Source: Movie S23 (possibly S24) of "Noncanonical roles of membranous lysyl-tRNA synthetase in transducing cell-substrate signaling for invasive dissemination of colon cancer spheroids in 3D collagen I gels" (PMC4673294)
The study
The authors embed spheroids of human colon cancer cells in 3D collagen I gels, film them, and test how KRS and adhesion signalling affect cell behaviour.

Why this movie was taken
It probably belongs to a set testing focal adhesion kinase (FAK). The cells are most likely HCT116 with KRS stably knocked down by shRNA, infected for 12 h with an adenovirus carrying HA-tagged FAK, either an active, N-terminally deleted form or wild type; which form, and which knockdown clone, is unsure. Spheroids sit in collagen I (2 mg/ml); imaging began about 3 h after embedding. A single grey panel resembling transmitted light, with no fluorescent marker visible. The printed clock runs from 00:00 to 001:05:59, read as days:hours:minutes, so about 30 h. The stated frame interval does not fit this clock. Scale bar 40 µm.

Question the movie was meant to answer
How do the spheroid outline and the cells at its edge behave over time, and do any cells move into the surrounding gel?

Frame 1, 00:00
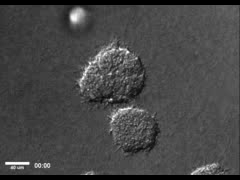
Two compact colon cancer spheroids, probably HCT116 cells with KRS knocked down and FAK added back, sit in collagen I as cohesive tissues whose cells still hold to one another. Cell-cell adhesion, largely through E-cadherin in such epithelial cells, keeps the mass together, while integrins on the outermost cells bind collagen and recruit FAK. In other carcinoma cells, FAK with Src and paxillin turns over adhesions and drives the protrusion and traction needed to enter the matrix. The study links KRS to this adhesion signalling, so the test is probably whether extra FAK restores invasion to cells lacking KRS.

About 3 h after embedding, no cell has clearly left either spheroid. The larger, roughly 110 µm across, is a dome with one flattened side facing its rounder neighbour of about 80 µm, and only a narrow strip of gel separates them. Individual cell borders are hard to resolve inside, which fits tight packing. The rims are already engaging the gel: short, fine spikes fringe both spheroids, longest at the larger one's apex. These are probably thin protrusions from edge cells, though collagen fibres gathered at the surface could look similar. One frame cannot show whether they extend, pull or retract.

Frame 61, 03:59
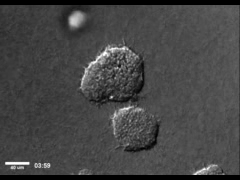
Over these four hours the edge cells keep probing the collagen, but neither spheroid invades. Both outlines draw in by roughly 5% and smooth out, and the larger spheroid's rim becomes more angular. This probably reflects actomyosin tension pulling through cell-cell junctions along the outer cells, with adhesion still outweighing traction on the gel, although a small focus change could contribute.

The dense fringe thins to fewer, separate spikes that turn over. Those on the larger spheroid's sloping flank stand out around 02:00 and then shorten, while a thin one at its apex is prominent from about 03:00 onward. The smaller spheroid keeps a spike at its lower corner. This turnover favours filopodia-like protrusions over passive collagen fibres, and suggests that most contacts do not mature into lasting anchors.

Inside the larger spheroid, the texture coarsens into rounded grains with a small dark pit, possibly cells rounding or rearranging. No cell body has followed a protrusion into the matrix.

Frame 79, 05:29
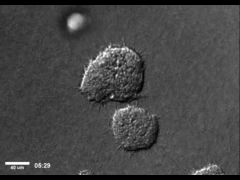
The edge cells are probing the collagen more widely, reversing the earlier thinning of the fringe, but the spheroids still hold together. Between about 04:29 and 05:29, short spikes multiply along the larger spheroid's sloping flank and on its underside, and others reach from the smaller spheroid's rim. Most are about 10 µm or less, which suits actin-based filopodia sampling collagen through integrins. FAK activity could promote this, but nothing in this movie reports it.

The thin apex spike stays in place throughout, so at least one contact is longer-lived than the general turnover suggested, while the smaller spheroid's lower-corner spike shortens and new ones appear beside it.

The larger spheroid's flank becomes more angular: by 05:29 the rim below runs straight up to a spiked step, with a dip between the step and the apex. Actomyosin tension pulling the rim taut between local contacts probably explains this, since the spheroid's size barely changes. The smaller one rounds slightly. The dark pit fades as the internal grain shifts, so it was not a lasting cavity. No cell body enters the gel, and the two masses remain separate.

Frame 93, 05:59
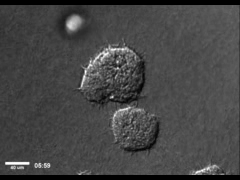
The outer cells are tightening the spheroid surface while swapping many small protrusions for fewer, more distinct ones. Over this half hour the larger spheroid's sloping flank becomes a smoother arc, and its short spikes thin to a few, including a longer, apparently forked one and another at the lower corner. Cortical actomyosin tension, carried across cell-cell junctions, probably smooths the rim, while actin polymerisation drives the local probing. The two apex spikes hold their places, which suggests stable integrin attachment there, although adhesions are not visible.

The smaller spheroid's upper edge flattens, its lower-corner spike largely disappears and others point from its underside. In the gap between the spheroids, a thin loop now stands out where spikes had been; it could be crossing protrusions or a small bleb, and does not show fusion.

Near the larger spheroid's apex, a rounded, grainy patch appears, possibly a cell rounding or shifting into focus. No cell body enters the gel.

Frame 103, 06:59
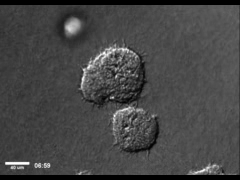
The outer cells are widening their contact with the collagen again while the spheroid body rounds up. By 06:29 the forked flank spike is gone, and by 06:59 many short spikes cover the larger spheroid's apex and upper flank, with a new one near the lost fork. Probing therefore seems to rise and fall, probably as actin-based protrusions form and fail to anchor. One apex spike still holds its place.

The larger spheroid's pointed lower corner softens into a rounder bulge, probably as cortical tension and small cell shifts even out the rim. Its grainy patch is gone by 06:29, leaving a dark cleft that changes shape, and pits appear inside the smaller spheroid. Cells may be rearranging, though focus could contribute.

The smaller spheroid extends a clearer spike from its underside. The loop between the spheroids persists for an hour, which makes a single short-lived bleb unlikely. No cell body enters the gel, and the two remain separate.

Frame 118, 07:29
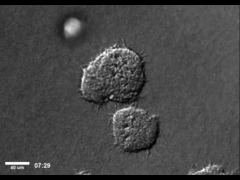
The outer cells are again dropping many of their protrusions while keeping a few, so the burst of probing seen at 06:59 was short-lived. Fine spikes thin out along the larger spheroid's upper flank, but clusters remain at its apex and at the corner of its flank. The long apex spike still holds its base, though it now leans slightly. Selective retention suggests that only some integrin contacts resist retraction, perhaps with FAK helping adhesions turn over elsewhere.

The smaller spheroid's shoulder pushes out slightly beside a deepening notch, probably as an edge cell bulges or shifts against its neighbours. Its underside spike persists. The loop between the spheroids is still distinct, now more than an hour old. That makes it one of the longer-lived structures in the gap, as crossing protrusions anchored at both ends or a gathered collagen strand might be, but it does not thicken into a bridge of cells.

The larger spheroid's central cleft breaks up into finer grain, so it was not a stable cavity; cell rearrangement or focus could explain this. No cell body enters the gel.

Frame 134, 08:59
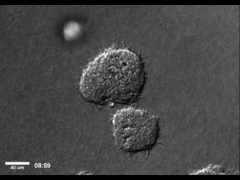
The larger spheroid pushes a small rounded body out of the notch on its underside, while its edge cells begin another round of probing. This bright body has sat inside the rim since the recording began. It is still there at 07:59, lies about 8 µm farther out by 08:29, just outside the rim, and by 08:59 is a distinct bead about 5 µm across in the gap. That is small for a whole cell, so it is more likely an apoptotic fragment, a bleb or trapped debris squeezed out by neighbouring cells than an invading cell. Its single quick step after hours without movement fits expulsion better than crawling.

The angular flank corner holds until about 08:29, then rounds off by 08:59 as fine spikes spread along the upper flank. Local anchorage there has probably released, letting cortical tension smooth the rim. The apex spikes persist, as does the smaller spheroid's underside spike, which now looks forked, while that spheroid's shoulder bulge subsides.

A pit and rounded outlines inside the larger spheroid suggest cell rearrangement, though focus may contribute. No intact cell visibly enters the gel.

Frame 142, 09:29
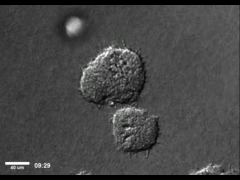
The outer cells on the larger spheroid's flank pull the rim back into a corner, with a spike cluster at its tip, while most fine spikes along the upper flank disappear. The straightened edge between corner and apex suggests tension held between two anchored points, probably actomyosin pulling against surviving integrin contacts. The corner's return within half an hour weakens my earlier suggestion that anchorage there had simply released; the flank may be alternating between tension and relaxation.

The oval outline beside the larger spheroid's notch vanishes and more pits appear beneath the apex. In the smaller spheroid, the internal clefts darken and the shoulder notch deepens. Cells may be shifting along their junctions, though focus could contribute. The smaller spheroid keeps its longest underside spike and shows clearer short ones beside it.

The shed bead stays beside the notch, so it shows no sign of migrating. No cell body leaves either spheroid; the out-of-focus body nearby moves about 8 µm, but whether it is a cell is unclear.

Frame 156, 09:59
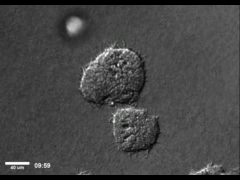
The larger spheroid mostly holds its shape while its interior reorganises, so the edge and the core are not changing in step. Its flank corner stays in place with its spikes, which supports a locally anchored, tensed rim. Inside, long curved seams now run from the underside notch toward the far lower edge, and a smooth rounded patch appears just beneath the upper flank. These could be borders between cells lengthening or sliding past one another, although a slight focus change could also reveal them. Several pits under the apex fill in or shift, so they were probably not stable lumens.

Probing is redistributed: apex spikes stand out more clearly, while one below the notch's outer lip shortens. The smaller spheroid gains spikes on its shoulder facing the bead and keeps those on its underside; its upper cleft persists while the lower ones break into a zigzag.

The bead stays put, which fits debris better than a migrating cell. No cell body enters the gel.

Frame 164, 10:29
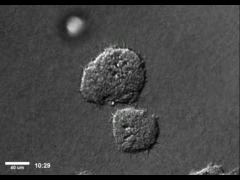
The larger spheroid's cells are probably drawing into line along one axis, while its flank corner tightens further. The curved seams near the underside notch persist and frame a smooth, elongated patch, perhaps a stretched edge cell. Straighter, nearly parallel lines now run obliquely above them toward the opposite rim. Stretched cell borders under actomyosin tension could produce these lines, as could folds or collagen fibres lying across the surface; a focus change might also reveal them. The smooth patch under the upper flank is gone, so it was not a lasting feature.

The flank corner now forms a sharper step, with a slight dip in the rim above it, which fits continued pulling around a local anchor. More fine spikes fringe the apex, so its edge cells are probing again while the body keeps its size. The loop in the gap, present for hours, shrinks to faint spikes, so the spheroids lose this possible link instead of fusing.

In the smaller spheroid, the zigzag clefts straighten into a longer oblique one and the underside spikes become fewer and shorter, with one still clear near the lower corner. The bead stays at the notch, and no cell body enters the gel.

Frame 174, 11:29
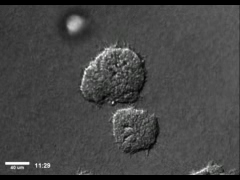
The larger spheroid's flank relaxes between 10:59 and 11:29, after holding its stepped corner for the first half hour. The dip above the corner fills and the rim becomes a fuller curve, probably because an edge cell bulges outward or a local contact slackens. This is another turn of the tighten-and-release pattern, with no net advance into the collagen.

The oblique parallel lines inside fade over the hour and give way to rounded grain, which weakens my suggestion that cells were drawing into line; folds or a focus shift now explain them at least as well. The pits beneath the apex persist, joined by a narrow cleft running toward the rim, possibly a gap between cells.

In the smaller spheroid, the long oblique cleft shortens beside a rounded swelling, probably a cell shifting or rounding. Some rim spikes shorten there, but the one near its lower corner lasts, as do the larger spheroid's apex spikes. The bead stays put, and no cell body enters the gel.

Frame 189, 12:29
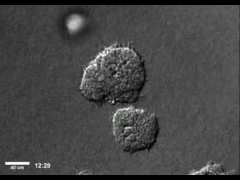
The larger spheroid's flank tightens again, re-forming its corner by 11:59 with a few spikes at the tip and a nearly straight rim running to the apex. The corner's return at about the same place supports a persistent or readily renewed collagen anchor, with actomyosin probably pulling the rim taut from it. By 12:29 the corner remains but its spikes are shorter, so the rim can stay angular without long visible protrusions. At the apex, a bent spike becomes distinct and persists as its neighbours change.

Inside, the narrow cleft toward the rim closes by 11:59 and the pits beneath the apex become smaller and shallower by 12:29, so they still look like transient gaps rather than a stable lumen. A smooth oval in the flank lobe brightens, then dims, perhaps a cell rounding or shifting focus.

The smaller spheroid's swelling flattens and its lower-corner spike shortens, while its outline rounds slightly. The bead stays at the notch, and no cell body enters the gel.

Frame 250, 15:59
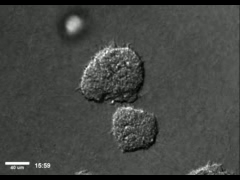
The larger spheroid's flank slowly gives up its corner, while its apex cells keep a firmer hold on the collagen. The corner is still clear at 13:29, softens through 14:59 and is a nearly even arc by 15:59, with only short spikes along it. Local anchorage has probably weakened, letting cortical tension round the rim, although this corner has re-formed before.

At the apex, neighbouring spikes give way by 13:59 to a broad-based, tent-like point that lasts to 15:59. Protrusions sharing an adhesion site, or collagen drawn toward the rim, could produce this. A longer spike also appears low on the flank lobe by 15:59, so probing continues as spikes beneath the notch shorten.

Inside, the pits break up and an oblique dark seam forms by 13:59, possibly a border between cell groups, though focus could contribute. The smaller spheroid loses most underside spikes and keeps its internal cleft. The bead stays at the notch, and no cell body enters the gel.

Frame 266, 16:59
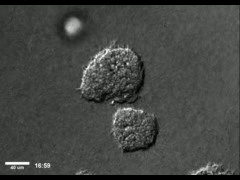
The larger spheroid's flank is tightening again while its longer-lived contacts hold. The even arc persists at 16:29, but by 16:59 a blunt corner with a small spike cluster returns on the flank, and the rim below it runs straighter toward the lower lobe. This is roughly where the corner formed before, so the earlier softening was not a lasting loss of anchorage; actomyosin is probably pulling again on a renewed collagen contact.

On the underside, beyond the bead, a smooth flap with a thin, sharp edge stands out by 16:29 and persists. An edge cell flattening along the surface could form it, as could a broad bleb or a fold. It stays joined to the spheroid and gains no clear ground.

A smooth, elongated outline also appears just inside the rim below the apex, possibly another flattened edge cell or fold. The tent-like apex point holds its base but looks more splayed, and the low flank spike stays, so both outlast most protrusions seen here.

By 16:59 the oblique seam breaks up into coarse grain and small pits. The smaller spheroid coarsens at the same time, so focus may explain much of this. Its clefts persist, the bead stays put, and no cell body enters the gel.

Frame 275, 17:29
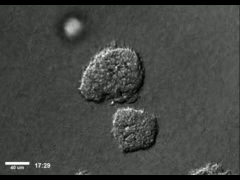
The larger spheroid's flank lets go of its corner again within this half hour, while its tension seems to shift toward the lower lobe. The blunt corner and its spike cluster smooth into an even arc, so the renewed contact was brief. Lower down, the long flank spike shortens to a stub, but its base broadens and the rim there draws to a point. An edge cell may be pulling itself along a protrusion that stayed attached, although simple retraction could look similar.

At the apex, the tent-like point gathers into a narrower peak over the same base, and separate fine spikes stand out beside it, so the most durable contact persists as its neighbours probe.

The smooth outline below the apex disappears, which favours a surface fold or passing cell shape over a stable flattened cell. A dark pit opens above the underside notch, possibly a gap between shifting cells or a focus effect. The smaller spheroid changes little, the bead stays put, and no cell body enters the gel.

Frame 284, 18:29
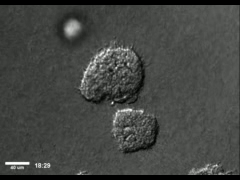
The larger spheroid's lower lobe lets go of its point while edge cells elsewhere extend new protrusions. The point holds at 17:59, but by 18:29 the rim there has rounded and drawn back, leaving a thin spike beyond it. This weakens my suggestion that an edge cell was pulling itself forward; cortical tension has probably outpulled a weak collagen contact. The flank stays an even arc with a few short spikes.

At the apex, the narrow peak splays again over the same base and one spike reaches farther, so this contact persists while its protrusions turn over. Fine spikes about 10 µm long also become visible on the side opposite the flank.

Inside, the pit above the notch narrows, while a central pit and a curved cleft nearer the opposite rim are clear at 17:59 and persist, possibly gaps between shifting cells. The smaller spheroid's upper edge straightens between two corners, as expected if its outer cells tighten. The bead stays put, and no cell body enters the gel.

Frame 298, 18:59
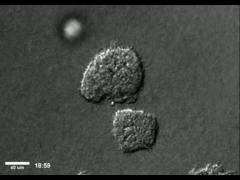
The smaller spheroid's outer cells are now tightening its underside as well as its upper edge, giving it a more four-sided outline. The underside bows slightly inward between two lower corners, and fine spikes show at the corner farther from the flank side. A rim pulled inward between fixed points suggests actomyosin tension between local collagen contacts, as proposed for the larger spheroid's flank, although the adhesions themselves cannot be seen.

The larger spheroid keeps its overall shape. Its apex contact persists, and short spikes become clearer along the upper flank, so edge cells there are probing again. The thin spike on the lower lobe remains without drawing the rim outward, further evidence that it exerts little effective pull.

Inside, the central pit narrows into an oblique slit while the curved cleft holds, as expected if cells press together around a gap; the finer grain in both spheroids could partly reflect focus. The bead stays put, and no cell body enters the gel.

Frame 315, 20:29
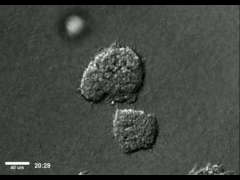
The larger spheroid's edge cells concentrate their probing into one strong apex protrusion, then lose it without following it into the gel. The splayed spikes gather by 19:59 into a narrow spire about 15 µm long, but by 20:29 it has collapsed into a low tuft leaning toward the flank over the same base. The tip has probably retracted or bent while integrin contacts near the base held, so even the most durable site supports no net advance. The thin spike on the lower lobe is short at 19:59 and clear again at 20:29, so it too seems to renew in place.

Inside, pits beneath the apex enlarge by 19:29 and persist, while the central slit gives way to a rounded outline by 20:29, possibly a cell shifting into the gap or into focus. The smaller spheroid's upper corner sharpens into a spike in the gap, and the adjoining side straightens, suggesting tension pulling against a local contact. The bead stays put, and no cell body enters the gel.

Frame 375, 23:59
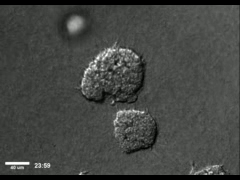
The larger spheroid folds inward at its underside, setting the lower lobe apart more clearly. The oblique notch of 20:29 cuts sideways beneath the dome from about 20:59 and is a steep-sided cleft by 23:59, while the lobe rounds up beside it. Cells there are probably contracting or rearranging while staying joined, so this is reshaping and not splitting or invasion. On the far side of the bead, the thin-edged flap rounds into a small lobe, which also stays attached.

At the apex, the low tuft becomes a pointed protrusion again by 20:59, and long spikes persist there to 23:59. Its rapid renewal supports a durable collagen contact at the base. The spike beneath the lower lobe disappears by 21:59, whereas the lateral one stays without pulling the rim outward.

The pits beneath the apex last for three hours, longer than most internal gaps, and one is still dark at 23:59 after the others narrow. The central rounded outline fades, possibly through cell movement or focus.

The smaller spheroid loses the sharp spike at one upper corner and fills its shoulder notch, rounding as local tension probably relaxes, while a thin new spike rises from that shoulder by about 22:59. The bead stays beside the cleft, and no cell body enters the gel.

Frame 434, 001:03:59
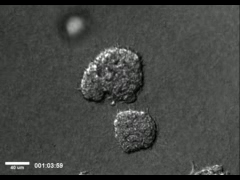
The larger spheroid is reorganising along a boundary between its lower lobe and main dome. By 001:01:59 a small bulge and dark pit appear where the flank meets the lobe; the pit persists and broadens into a curved groove by 001:03:59, roughly facing the established underside cleft, and the rim above it dips. Cells there are probably contracting or slipping along shared junctions, but the lobe stays joined, so this is not fission. Along the underside, fresh dark gaps open between the bead and the thin-edged flap by 001:01:59, so the flap stands out as its own small rounded lobe.

The long apex protrusion gives way to short, fine spikes by about 001:01:29 and is not rebuilt, so that durable contact has probably weakened. At the lateral spike, the rim draws to a point from 001:01:59 to 001:02:59, then rounds back, another pull without advance. The dark apex pit lasts at least until 001:02:59.

The smaller spheroid keeps the thin spike at its shoulder, while curved outlines emerge in its lower half, perhaps a rounding cell, surface folds or focus. The bead stays put, and no cell body enters the gel.

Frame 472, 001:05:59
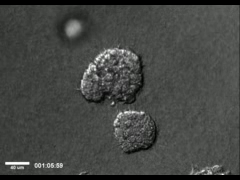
Both spheroids end the recording as cohesive tissues, with edge cells still probing the collagen but no cell body entering it. The larger spheroid nearly holds its outline. The pit between its lobe and dome keeps its size and stays dark, while the rim above keeps a small nick, so that boundary probably remains under contractile tension without splitting. The small rounded flap on the underside also stays attached. A short forked spike stands out at the apex by 001:05:59, suggesting modest renewed probing there, and the lateral spike persists without advancing the rim.

The smaller spheroid loses its shoulder spike by 001:04:59, and its curved internal outlines fade by about 001:05:29. This favours temporary folds, cell shifts or focus over a lasting structure, while its rim rounds slightly.

Across 30 h, these cells repeatedly made and withdrew protrusions, apparently with cell-cell cohesion and cortical tension outweighing traction. In the same study, judged by file order, parental HCT116 spheroids with control virus send elongated cells out of the rim by about 12 h, whereas knockdown spheroids with control virus stay compact. These two spheroids therefore behave like the knockdown: if FAK was added back, it did not visibly restore invasion here.

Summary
These colon cancer spheroids behave as cohesive tissues: edge cells probe collagen with thin, probably actin-based protrusions, while cell-cell adhesion and cortical actomyosin tension appear to hold the mass together. At 00:00 a dense fringe of short spikes surrounds both spheroids. By 03:59 it has thinned, and probing then rises and falls, with bursts around 05:29 and 06:59. The larger spheroid's flank forms a corner, partly relaxes and re-forms it (07:29, 09:29, 11:59, 16:59), with the rim moving only 2–3 µm, probably as tension pulls against renewable integrin contacts. Its apex is the longest-lived site of probing, building a 15 µm spire at 19:59 that collapses by 20:29, renews, then gives way to short spikes by about 001:01:29. A thin-edged flap stands out on its underside from 16:29 and never leaves. The underside notch deepens into a cleft by 23:59, and a facing pit opens by 001:01:59, yet the lobe stays joined. The smaller spheroid becomes four-sided around 18:59, then rounds, ending about 10% narrower with few spikes.

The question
The movie answers the behavioural question clearly for the two fully visible spheroids: neither sends a cell body into the gel over 30 h. Frames 00:00, 07:29, 11:29, 18:29 and 001:05:59 show changing protrusions around rims that stay continuous and gain no ground. The bead beside the notch, pushed out of the rim by 08:29, is too small for a typical whole cell and does not migrate. Invasion out of the focal plane could be missed, and the cut-off spheroids cannot be judged. The wider FAK question is answered only partly. In the study's companion movies, identified by file order, parental spheroids with control virus send elongated cells out by about 12 h and have shed cells by 23 h. Knockdown spheroids with control virus, and knockdown spheroids given active FAK, stay compact over 30 h. The spheroids here match the knockdown, so any added FAK did not visibly restore invasion, but its expression is not shown and each condition is one field.

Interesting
1. The flank corner repeatedly sharpens at about the same place. A persistent collagen attachment or a locally contractile group of cells could explain this. I am confident of the place, moderately confident of the repeated tightening because the movements are small, and less sure of the cause. Imaging paxillin, myosin and collagen together, then inhibiting ROCK or integrin β1, would distinguish them.

2. The cleft and facing pit set the lobe apart from the dome. This could reflect a weak junctional boundary, two earlier aggregates joined incompletely, or local cell death. I am confident the cleft deepens and that the pit lasts four hours, but unsure what the pit is. E-cadherin and caspase reporters in 3D time-lapse, with differently labelled starting aggregates, would test these ideas.

3. The smaller spheroid narrows from about 78 to 70 µm as its fringe thins, losing about 17% of its projected area while the larger loses about 6%. Compaction with loss of matrix contact is possible, as are cell loss or poor health. Its fine texture stays as sharp as at the start, so gross defocus is unlikely, though part of the early drop could be settling focus. I am moderately confident of the narrowing. Volume imaging with nuclear, viability and actin labels would separate compaction from cell loss.

